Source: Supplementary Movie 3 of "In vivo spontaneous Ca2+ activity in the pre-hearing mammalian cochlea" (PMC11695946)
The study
The authors surgically open a small window in the bone over the apical coil of the cochlea in anaesthetised mice, before the age at which hearing begins, leaving the membranes beneath intact. They use two-photon microscopy to follow calcium in inner hair cells, supporting cells and nerve terminals.

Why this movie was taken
It is part of the basic description of supporting cells in the greater epithelial ridge (GER), a region next to the inner hair cells. The mouse is 4 days old (GCaMP6f fl/fl Pax2-Cre+/-). Pax2-Cre puts the calcium sensor GCaMP6f (brighter when calcium rises) in most inner ear cells, including supporting cells and, to some extent, hair cells. No stimulus is applied. Greyscale; top panel "original", bottom panel "processed" (filtered and motion-corrected) version of the same recording. Cell types are not labelled. Breathing shifts focus; affected frames are replaced by stills, so the processed movie may seem to freeze. Clock in seconds, 0 to about 199 s, played at 3x. Scale bar 20 µm.

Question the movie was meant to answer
What, if anything, does calcium do in this tissue over time, and where?

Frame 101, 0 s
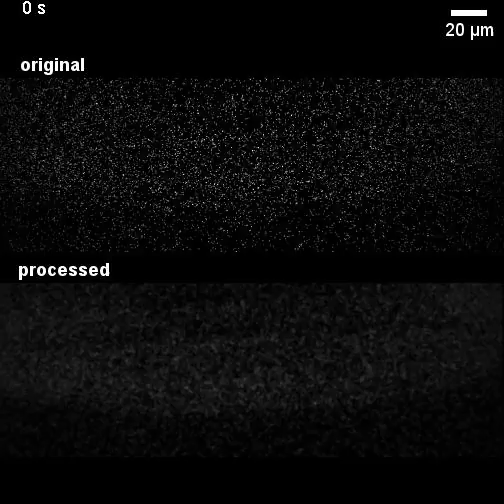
The tissue is the sensory epithelium of a 4-day-old cochlea, more than a week before hearing begins. Its greater epithelial ridge is a transient sheet of tall supporting cells on the medial side of the inner hair cells, joined by connexin 26 and 30 gap junctions. Work in explants shows that these cells spontaneously release ATP through connexin hemichannels. The ATP acts on P2Y receptors on the same and neighbouring cells, and IP3 then releases calcium from the endoplasmic reticulum, so a signal can spread from cell to cell. The calcium opens TMEM16A chloride channels, and the potassium that leaves with chloride depolarises nearby inner hair cells, driving bursts in the auditory nerve before sound can. The movie tests whether such activity arises unprompted in the living animal, with blood supply and fluids largely intact.

At this moment the ridge appears to be at rest. GCaMP6f is dim throughout, and no cell or cluster rises above its neighbours in either version. The epithelium is a faint broad band that fades toward one edge, probably through differences in expression or depth. Photon noise hides cell outlines, so hair cells cannot be told from supporting cells, and small calcium rises could be missed.

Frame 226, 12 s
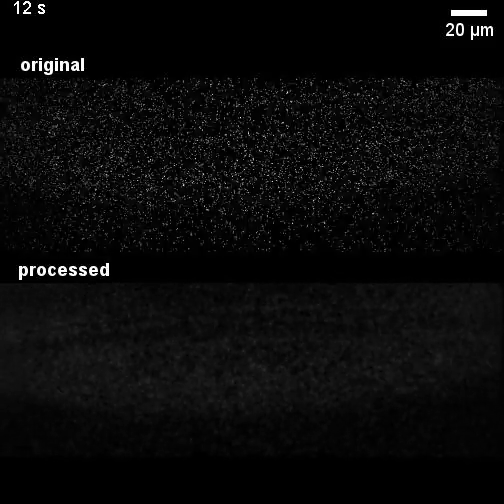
A small cluster of cells fired a brief calcium signal without any stimulus, the first spontaneous event here. By about 8 s, GCaMP6f brightened sharply in a row about 20–25 µm long, with two stalks ending in flared heads. The cluster was dim at 6 s and again by 10 s, so the signal lasted less than about 4 s. Because only these cells brightened, a breathing-related focus shift is unlikely.

The stalks stand about 9 µm apart, close to inner hair cell spacing, so the active cells are probably inner phalangeal or border cells whose processes pass between dark hair cells. Other supporting cells cannot be excluded without labels.

ATP-evoked, IP3-driven store release is a plausible cause, with gap junctions or local ATP coupling the few cells. The sampled moments show no spread into the wider ridge, so the trigger was probably weak or quickly cleared. The tissue is quiet again at 12 s.

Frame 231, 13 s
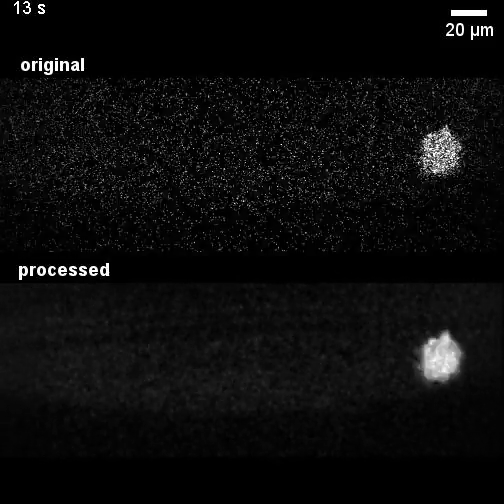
A second, larger calcium event is under way without any stimulus, and this one is spreading from cell to cell. In under half a second, GCaMP6f rises from baseline in a compact patch roughly 18 × 21 µm, which then grows to about 23 × 29 µm around nearly the same centre. The edge advances about 3–4 µm on each side, with a small spur leading at one point, so new neighbours are being recruited in most directions. The rest of the epithelium stays dim, which argues against a focus shift.

The patch is rounded and lacks the stalks of the first event, so it probably involves a group of tall GER supporting cells, though without labels this is a guess. The edge moves outward at roughly 10 µm/s. A front that recruits neighbours one after another fits the IP3-driven calcium waves described in explants, carried by released ATP and perhaps by IP3 passing through gap junctions; explanted apical turns at similar ages show waves whose area grows by a few hundred µm² per second [PMC6262317]. Brightening of initially dim edge cells could account for part of the growth. How far the signal will travel is still open.

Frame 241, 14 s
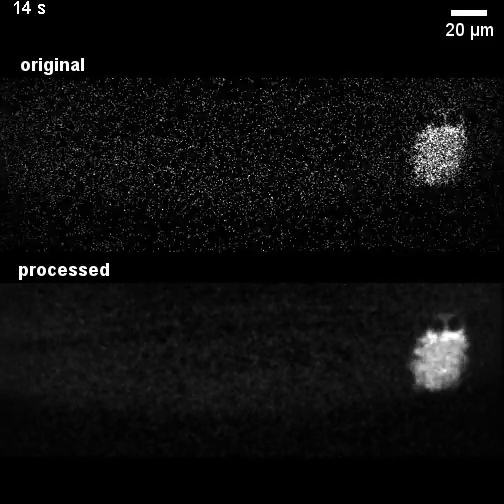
The calcium wave has reached what is probably the inner hair cell border and is still recruiting cells elsewhere. In a second or less, the active patch grows from about 23 × 29 to 32 × 34 µm, advancing 3–5 µm along the row on both sides and away from it. The lateral edge facing the row barely moves and becomes a straight, bright line, while a dimmer stalk with a flared head lights up about 9 µm beyond it.

The stalk stands between two dark, round profiles about 8–9 µm apart, probably inner hair cells, so it is likely an inner phalangeal cell process. Its likeness to the first event's stalks strengthens that identification and revises my reading of this event: it now spans both the ridge and the cells around hair cells. The spur seen earlier lies at the stalk's base and was probably the leading cell.

The dark profiles show no calcium rise, but weak sensor expression could hide one. Potassium released by these neighbours could depolarise them; the movie cannot show that.

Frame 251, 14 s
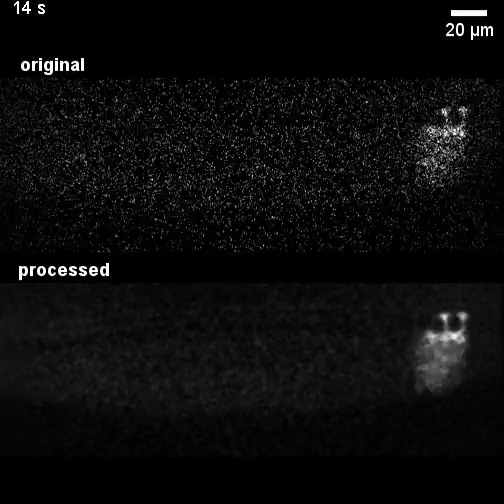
The calcium event is now shutting down in the ridge while it peaks later in the cells around the inner hair cells. In under a second, GCaMP6f falls markedly across the ridge patch, which stops expanding and draws in slightly along the row. The border row dims much less, the first stalk brightens, and a second flared stalk lights up about 9–10 µm along the row, outlining a dark, round profile, probably an inner hair cell. A simple focus loss would not easily dim one group while brightening its neighbours.

The likely cause is a lateral relay: ATP or IP3 reaches the inner phalangeal cells last, while pumps clear calcium and store release ends in the ridge cells. Slow filling of thin processes from their cell bodies could also contribute to the delay.

The pattern now resembles the first event in shape but not in origin: there the border row and stalks lit together and the ridge beside them stayed dim throughout. Cells around the hair cells therefore seem able to fire either at the end of a ridge wave or without one. The dark profile still shows no detectable calcium rise.

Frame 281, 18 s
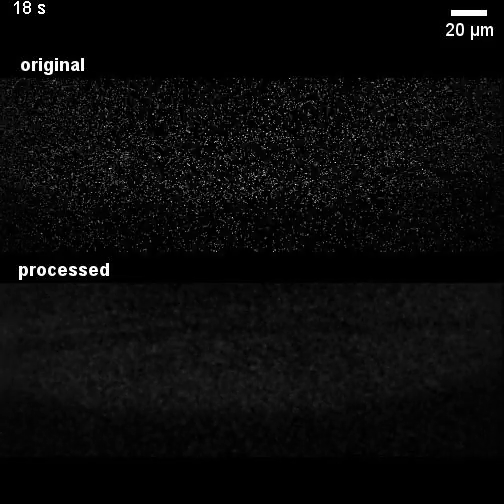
The active cells return to rest in roughly the order they were recruited. By 15 s GCaMP6f in the ridge patch has fallen to a faint haze, while the border row and both stalks still frame the dark, probable inner hair cell. By 16 s the later-lit stalk is the brightest remnant, and by 18 s all are at baseline. Breathing motion around 17 s blurs the exact end, but the whole event lasted about 4 s.

First on, first off fits a brief pulse passing through cells that each recover independently. Probably ATP is degraded, IP3 falls, and SERCA and plasma-membrane pumps clear the calcium. GCaMP6f decays in well under a second, so the sensor alone cannot explain the lingering stalks. Slower clearance there could contribute.

The wave never left its local patch, and the dark profile showed no detectable rise, so any effect on inner hair cells would probably be local too.

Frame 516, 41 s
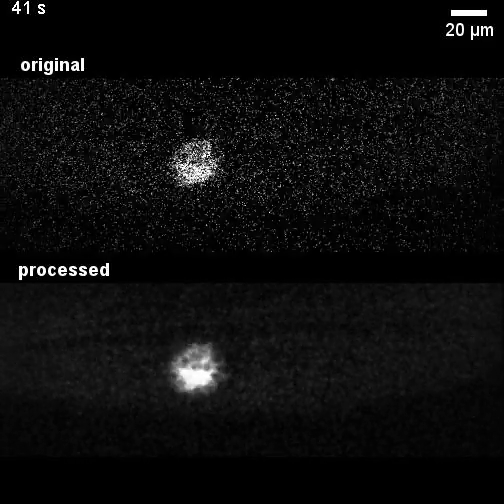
The tissue now fires one small site after another, at intervals of about 5–9 s, and one of them is a site that has only just fired. At 18–20 s a patch about 17 × 16 µm lights almost entirely inside the area of the 13 s wave, its last cells on the lateral side, so those cells could respond again about 5 s after their previous rise. At 27–29 s a patch about 12 × 16 µm fires near the medial edge of the epithelium. At 32–34 s another, about 23 × 21 µm, fires some 26 µm from it, and at 41 s a larger patch of about 29 × 29 µm fires roughly 40 µm further along the ridge. The processed picture is held through breaths near 27 and 33 s, but the original shows both events.

The tissue between sites is at baseline in each gap, so a continuous wave probably does not link them. Independent ATP release at each site is a simpler explanation. The quick repeat at the first site argues against a refractory period longer than a few seconds, though its second response is smaller and could reflect partly emptied stores.

The 41 s patch is uneven: a strongly active part meets a dimmer part with dark gaps only about 5 µm across. These lie medial to the file of larger, probable inner hair cell profiles, so the patch is probably still confined to the ridge.

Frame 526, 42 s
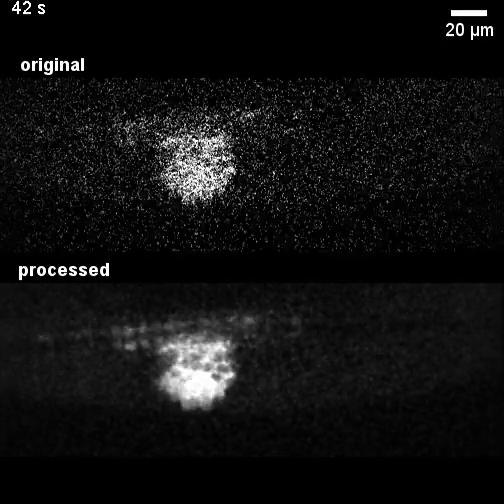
The calcium event is now both growing in the ridge and coupling to cells well lateral to it. Within about a second the patch expands from about 29 × 29 to 43 × 41 µm, advancing 4–9 µm per side, with the ridge part strongest. Laterally, active cells form a honeycomb around dark, round profiles.

Beyond it, faint beaded rows light up along more than 75 µm, far wider than the patch. A unit near the far end of these rows is already bright while those between it and the patch have barely begun to rise, so this is not the same creeping wave. They could be hair cells depolarised by potassium and admitting calcium through their own channels, or supporting cells reached by ATP. A small focus shift could contribute, but the rows also appear in the original recording.

The honeycomb lies medial to the single file of probable inner hair cells, and its gaps measure only about 5 µm, so they are probably inactive or poorly labelled supporting cells within the ridge. The local reach I inferred from the smaller event does not hold here.

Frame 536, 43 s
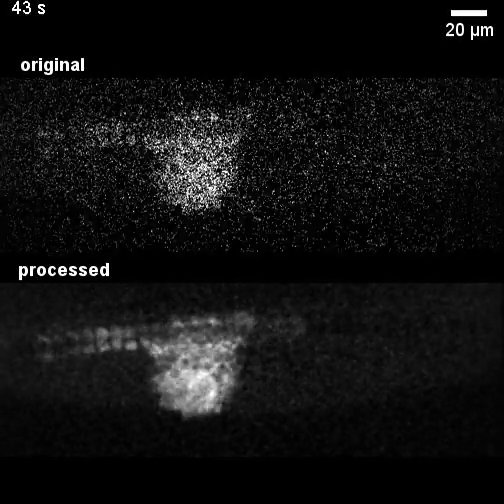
The calcium event is now declining in the ridge while its effect peaks in cells lateral to it. GCaMP6f dims clearly across the ridge patch, yet its rim still creeps outward, from about 43 × 41 to 50 × 45 µm, so edge cells are still being recruited as the core recovers.

The lateral rows brighten over a fraction of a second and then begin to fade. They now span about 150 µm, more strongly to one side of the patch, where units about 8 µm apart form a ladder. The ridge beside that ladder stays dark, so ridge calcium did not travel there to trigger it.

The ladder differs from the stalks of the 13 s wave. Those stood in the gaps between inner hair cell profiles, whereas the ladder's units lie closer to the profiles themselves, each lit on both sides of a darker centre. That is how an inner hair cell with a sensor-free nucleus would look, so hair cells depolarised together by spreading potassium are the better guess. The offset is only a micrometre or two, however, and inner phalangeal cells wrapping the hair cells, activated by ATP or through gap junctions, remain possible. In explants, ATP can also excite inner hair cells before the surrounding supporting cells respond [PMC6077211].

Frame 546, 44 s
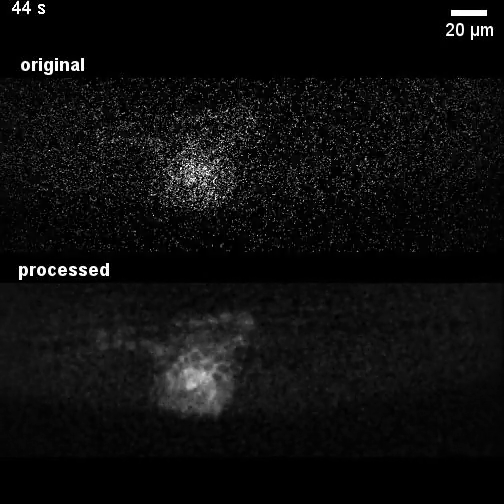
The calcium event is now ending, and the lateral cells farthest from the patch drop out first. Over about a second, the lit rows shrink from about 150 to 90 µm; the ladder fades almost to baseline, while cells directly lateral to the patch last longer. The ridge patch has stopped expanding and draws in slightly at its sides, leaving its strongest signal near the middle.

Here the core outlasts the periphery, so the first-on, first-off order of the smaller event is not a general rule. Probably the core received the most ATP and made the most IP3, so its stores release calcium longer. The ladder's quick fade suits hair cells whose calcium channels close as potassium is cleared, but weaker signals also sink into noise sooner, so this does not settle their identity.

The honeycomb's dark centres stay dark while their rims fade. GCaMP6f is largely excluded from nuclei, so these could be nuclei of active cells rather than inactive cells, as I suggested.

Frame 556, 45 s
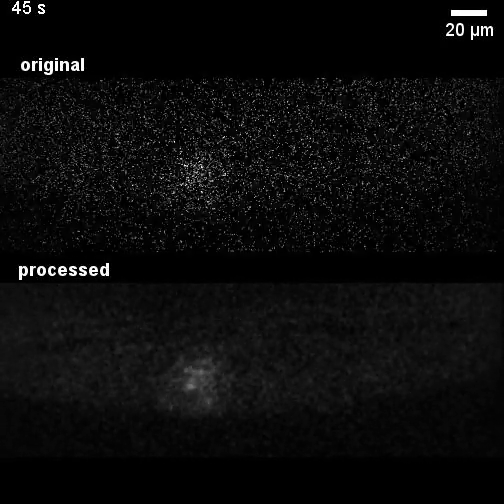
The calcium event is nearly over, and recovery has closed in on the ridge core. The lateral rows fade first: they are only faint traces within a fraction of a second and reach baseline while the ridge is still active. The honeycomb and outer ridge cells follow, shrinking the patch from about 45 to 33 µm along the ridge without moving its centre. By 45 s a dim haze surrounds a few brighter cells, about 15 µm across. Tissue motion blurs the finer detail, so the honeycomb's loss is partly optical.

The core probably received the most ATP and made the most IP3, so its pumps need longest to clear the calcium, although uniform dimming would also hide the weakest cells first.

In the smaller event the stalks outlasted the ridge; here the lateral rows go first. This weakly favours the rows being hair cells rather than the inner phalangeal cells inferred there. No new site fires, and the whole event has lasted at least 4 s.

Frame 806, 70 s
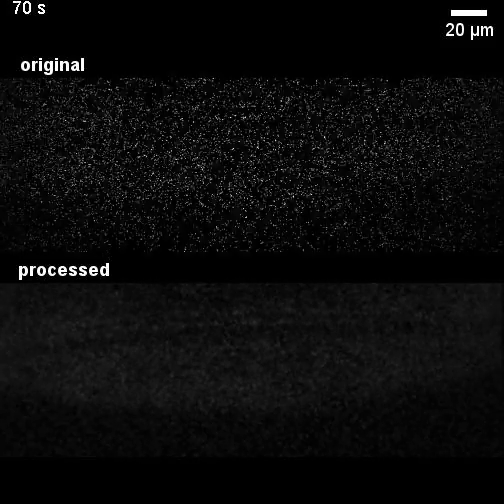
The ridge has finished its large calcium event and gone back to rest, with no new site firing. The last haze over the core fades by about 48 s, so that event lasted roughly 7 s. From then to 70 s GCaMP6f stays at its dim baseline throughout the epithelium, including the lateral rows; a tiny, dim rise could still hide in the noise.

The core keeps no lasting calcium rise, which suggests that pumps cleared it fully and argues against local injury, where damaged cells would probably stay bright. The silence also covers ridge cells that took no part in earlier events, so emptied stores or desensitised receptors at the fired sites cannot be the whole explanation. More probably, ATP release is infrequent and only occasionally reaches the threshold for a wave. The pause of some 20 s is already longer than any of the gaps between the first six events.

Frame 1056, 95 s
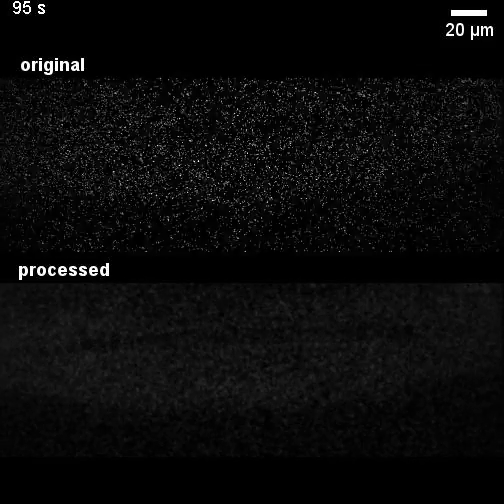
The ridge stays at rest throughout this interval: from 70 to 95 s GCaMP6f remains at its dim baseline, with no cell, cluster or lateral row standing out. The faint epithelial band and the file of dark, probable inner hair cell profiles are still in view, so a loss of focus is unlikely to explain the silence. Only a tiny, dim rise could have been hidden by noise.

The quiet has now lasted about 47 s, after six events in the first 48 s that began only 5–9 s apart, so the timing is irregular. Chance clustering of rare ATP release could produce this, as could slow tissue-wide changes in excitability, and too few events have occurred to decide.

The lateral rows are silent too, which is consistent with, but does not prove, their needing a ridge event to drive them.

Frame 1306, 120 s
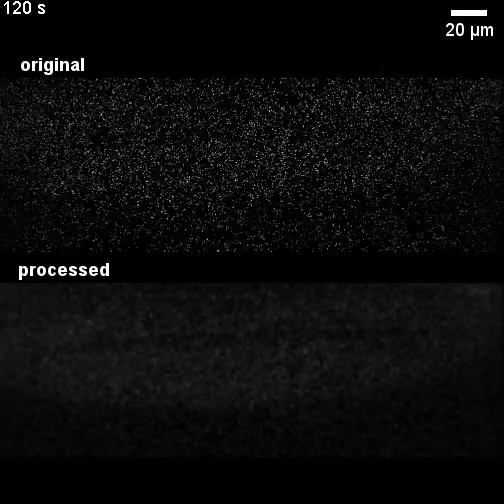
The ridge stays at rest for another 25 s: from 95 to 120 s GCaMP6f remains at its dim baseline, and no cell group or lateral row rises above photon noise. The epithelial band persists, so loss of focus or sensor is an unlikely cause.

The silence now lasts about 72 s, after six events in the first 48 s. A steady rate of random ATP release would seldom produce so uneven a record, so the chance clustering I offered earlier looks less likely, though six events are few. A slow drop in ATP release or P2Y responsiveness, or a change in anaesthetic state or local circulation, could each lower excitability; nothing here separates them. Anaesthesia is a real candidate, since in slightly older live mice supporting-cell waves are less frequent under 2.5% isoflurane than under ketamine–xylazine [PMC7618385]. Simple refractoriness is a weak explanation, because one site fired again within about 5 s earlier on.

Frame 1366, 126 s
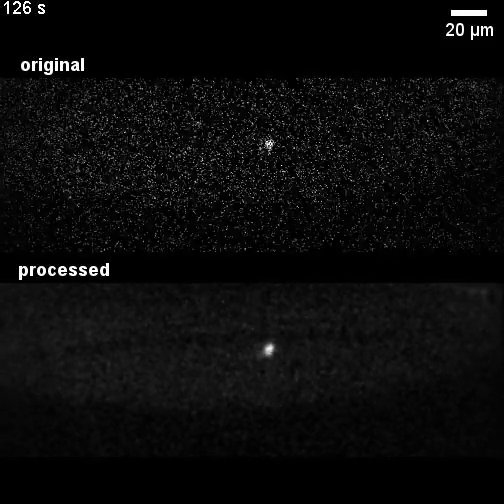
The ridge's long silence ends as two neighbouring cells, or very small groups, rise in turn beside the inner hair cell row. GCaMP6f is at baseline through 122 s; a faint spot about 4–6 µm wide appears at about 123 s, peaks, and is fading by 125 s. As it fades, a second spot lights about 6 µm along the row, so that both are faintly visible together, and by 126 s this one is a bright profile about 6–9 µm across. The processed picture at 123–124 s is held through a breath, so onset is approximate.

The first cell's signal lasted under about 2 s and spread no further than one neighbour, whereas the patch at 13 s gained several micrometres per side in under half a second. Probably the first cell released a little ATP, or passed on a little IP3, enough to bring only its neighbour to threshold; two independent rises so close together are less likely. The second is still growing, so it may stay local or start a wave.

The pause lasted about 75 s, so any drop in excitability was not permanent. No lateral row responds yet.

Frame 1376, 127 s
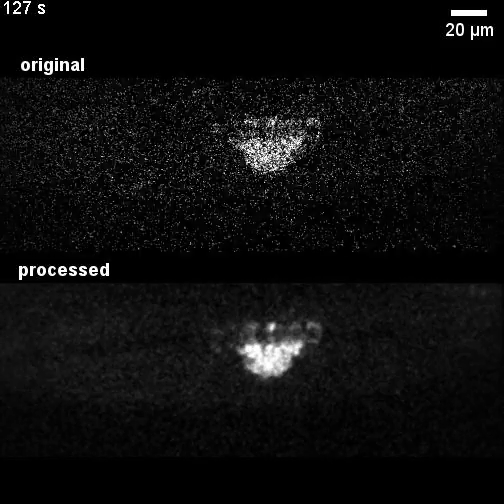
The second of the two cells was the start of a wave: a little over a second after it lit, the ridge around it fired in under a second. The active patch jumps from about 9 to 24 × 18 µm, then to 34 × 21 and 37 × 21 µm, so spread is explosive, then slows. The starter cell therefore probably built up ATP or IP3 until its neighbours crossed threshold; dilution and breakdown of ATP could then stall the front. The position of the first cell, dark for barely a second, lights again with the rest, so its refractory period seems short.

Recruitment is lopsided. The starter cell lies near the lateral border, and cells join medially and along the row, while the lateral edge stays straight and almost fixed. The inner hair cell row probably interrupts the coupled sheet there.

About 10 µm beyond, lateral cells light up last, over roughly 60 µm, wider than the patch. They form a stalk with a bright head and a ring 8–9 µm wide around a dark centre. The stalk stands between hair cell profiles, as an inner phalangeal cell would. The ring encircles one of those profiles: it could be supporting cells wrapping a silent inner hair cell, or the hair cell's own cytoplasm around a nucleus that excludes the sensor.

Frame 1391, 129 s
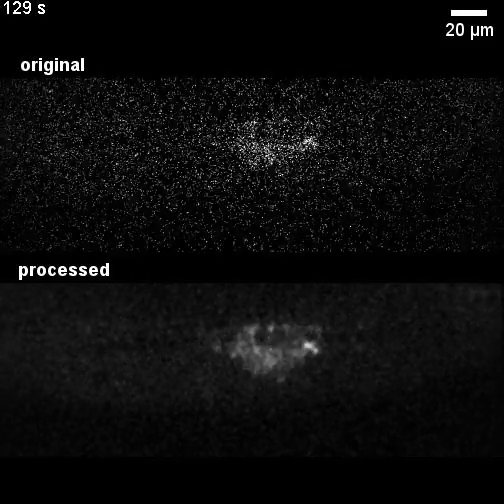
The wave has peaked and is shutting down in the ridge, while cells along the inner hair cell border are recruited late and recover late. The original shows the patch still extending medially at about 128 s, while the processed picture is held through a breath. By late 128 s, GCaMP6f in the ridge is falling although the patch has widened to about 50 µm along the row. By 129 s the ridge is a haze, and the brightest remnant is one or a few cells, about 8 µm across, at one end of the border, just outside the earlier patch. The core does not outlast the edge here; as in the 13 s event, late recruits stay active longest, probably because their ATP or IP3 arrived later.

A second stalk head lights about 9 µm from the first, and dark profiles between them stay dark, further supporting inner phalangeal cells around inner hair cells. Fainter lateral cells span roughly 95 µm before mostly fading by 129 s; potassium-driven hair cell calcium remains possible there.

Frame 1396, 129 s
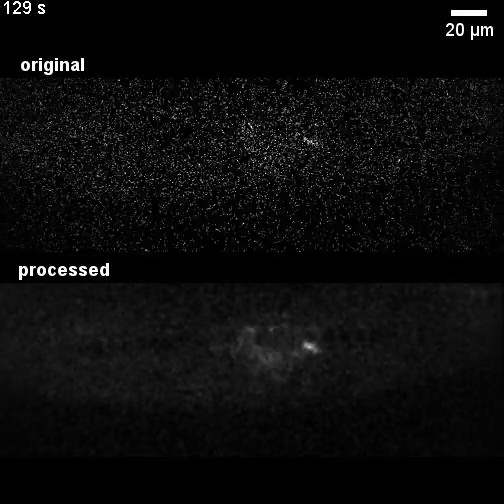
The ridge has almost finished clearing its calcium, while one cell, or a tight pair, at the end of the inner hair cell border stays active alone. In under a second, GCaMP6f across the ridge patch falls to a faint haze and the lateral cells drop to near baseline. The border remnant, about 9 × 6 µm, dims little in the processed version. Both stalks fade too, the first leaving only a weak trace, so cells around hair cells do not all recover late, as I suggested.

The neighbours' recovery shows that this cell's high calcium is not being shared effectively, nor is it restarting the wave. Probably it was recruited last and is simply at an earlier stage of its own release-and-clearance cycle; a stronger local ATP dose or slower pumping could also prolong it. Neighbours may be briefly refractory, or ATP may already be below threshold. The dark profiles between the stalks still show no detectable rise.

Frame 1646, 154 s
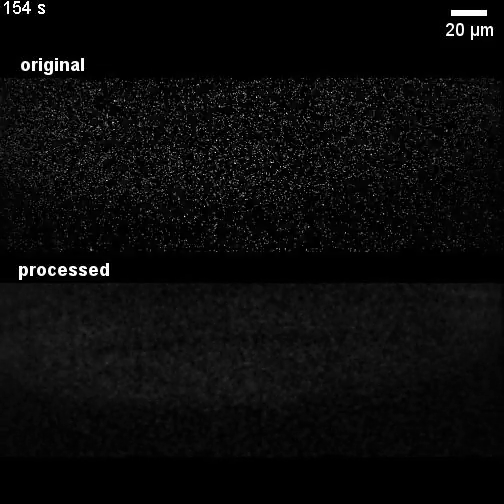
After the ridge and its border cells clear their calcium, two probable inner phalangeal cells fire one after the other, each alone. The cell or tight pair that remained active at 129 s is at baseline by about 130–131 s, so the event that began at 123 s lasted roughly 7 s. That cell's recovery, with no lasting glow, supports a late but otherwise ordinary release-and-clearance cycle and argues against injury.

At 135–136 s a slender stalk about 10 µm tall brightens weakly for about a second, and at 147–149 s a second, stronger, flared stalk lights about 9 µm further along the hair cell row. These are the same places in the row where the two stalks of the 13 s wave stood, in the gaps next to a dark inner hair cell profile. The ridge medial to them stays at baseline before and during both signals, so no wave delivered them. Inner phalangeal cells therefore seem able to start their own calcium rise, probably through ATP released very locally, and neither recruited a detectable neighbour.

Nine events in 154 s, most of them early, fit irregular ATP release that often reaches only one or a few cells and sometimes crosses the threshold for a wave.

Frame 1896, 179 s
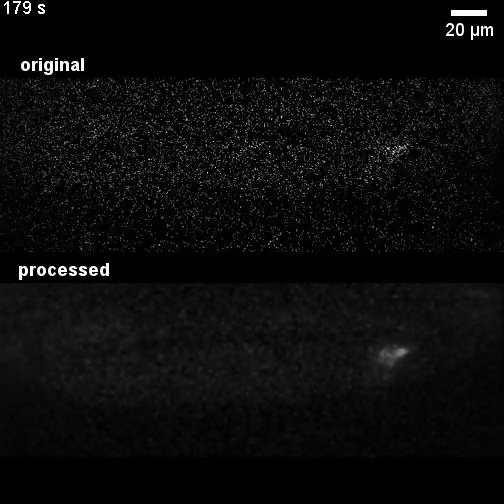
The ridge has become active again, with five sites firing between 161 and 179 s. A cluster of one or a few cells, about 8 µm across, flickers dimly near the medial edge of the epithelium for about 4 s from 161 s. At 169.5 s a few cells elsewhere light and become a patch of about 27 × 23 µm within about a second. As its ridge part fades, the signal is left in the border row at its lateral edge and in a flared stalk that lights beyond one end about 1.5 s after onset: the same ridge-to-border order as at 13 s. All are dark by about 173 s.

At 171 s a fainter stalk lights for under a second about 160 µm along the epithelium, with quiet tissue between and no signal in the ridge beside it. This is a third probable inner phalangeal cell firing alone. A tiny spot follows at 175 s far along the other side of the patch.

At 179 s a new group, about 16 × 11 µm, partly overlaps the 170 s patch and lies mostly beside it, so cells next to a recent wave remain excitable. Closely spaced events have thus returned, and activity probably comes in irregular bouts of local ATP release.

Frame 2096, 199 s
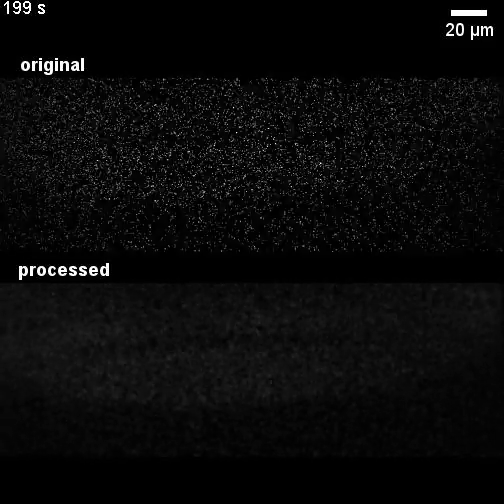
The last event relays calcium from the ridge to the inner hair cell border, after which the tissue returns to rest. Within about a second of the 179 s signal a stalk about 11 µm long with a flared head stands on the lateral side of the patch, and it stays bright while the patch fades from about 16 × 11 µm to a weak band about 23 × 13 µm. Both are gone from the original by about 181 s; the processed picture at 182 s is held through a long breath from about 180 s. The stalk probably belongs to an inner phalangeal cell reached late by ATP or IP3, as in the 13 s event. Such cells therefore respond in two ways here: last in a ridge wave, or alone.

GCaMP6f is at baseline from 183 to 199 s. Overall, unstimulated supporting cells fired about fourteen detected local events in irregular bouts, several reaching the border and each followed by full recovery. ATP release remains the likely trigger, but this movie does not test it, or hair cell excitation.

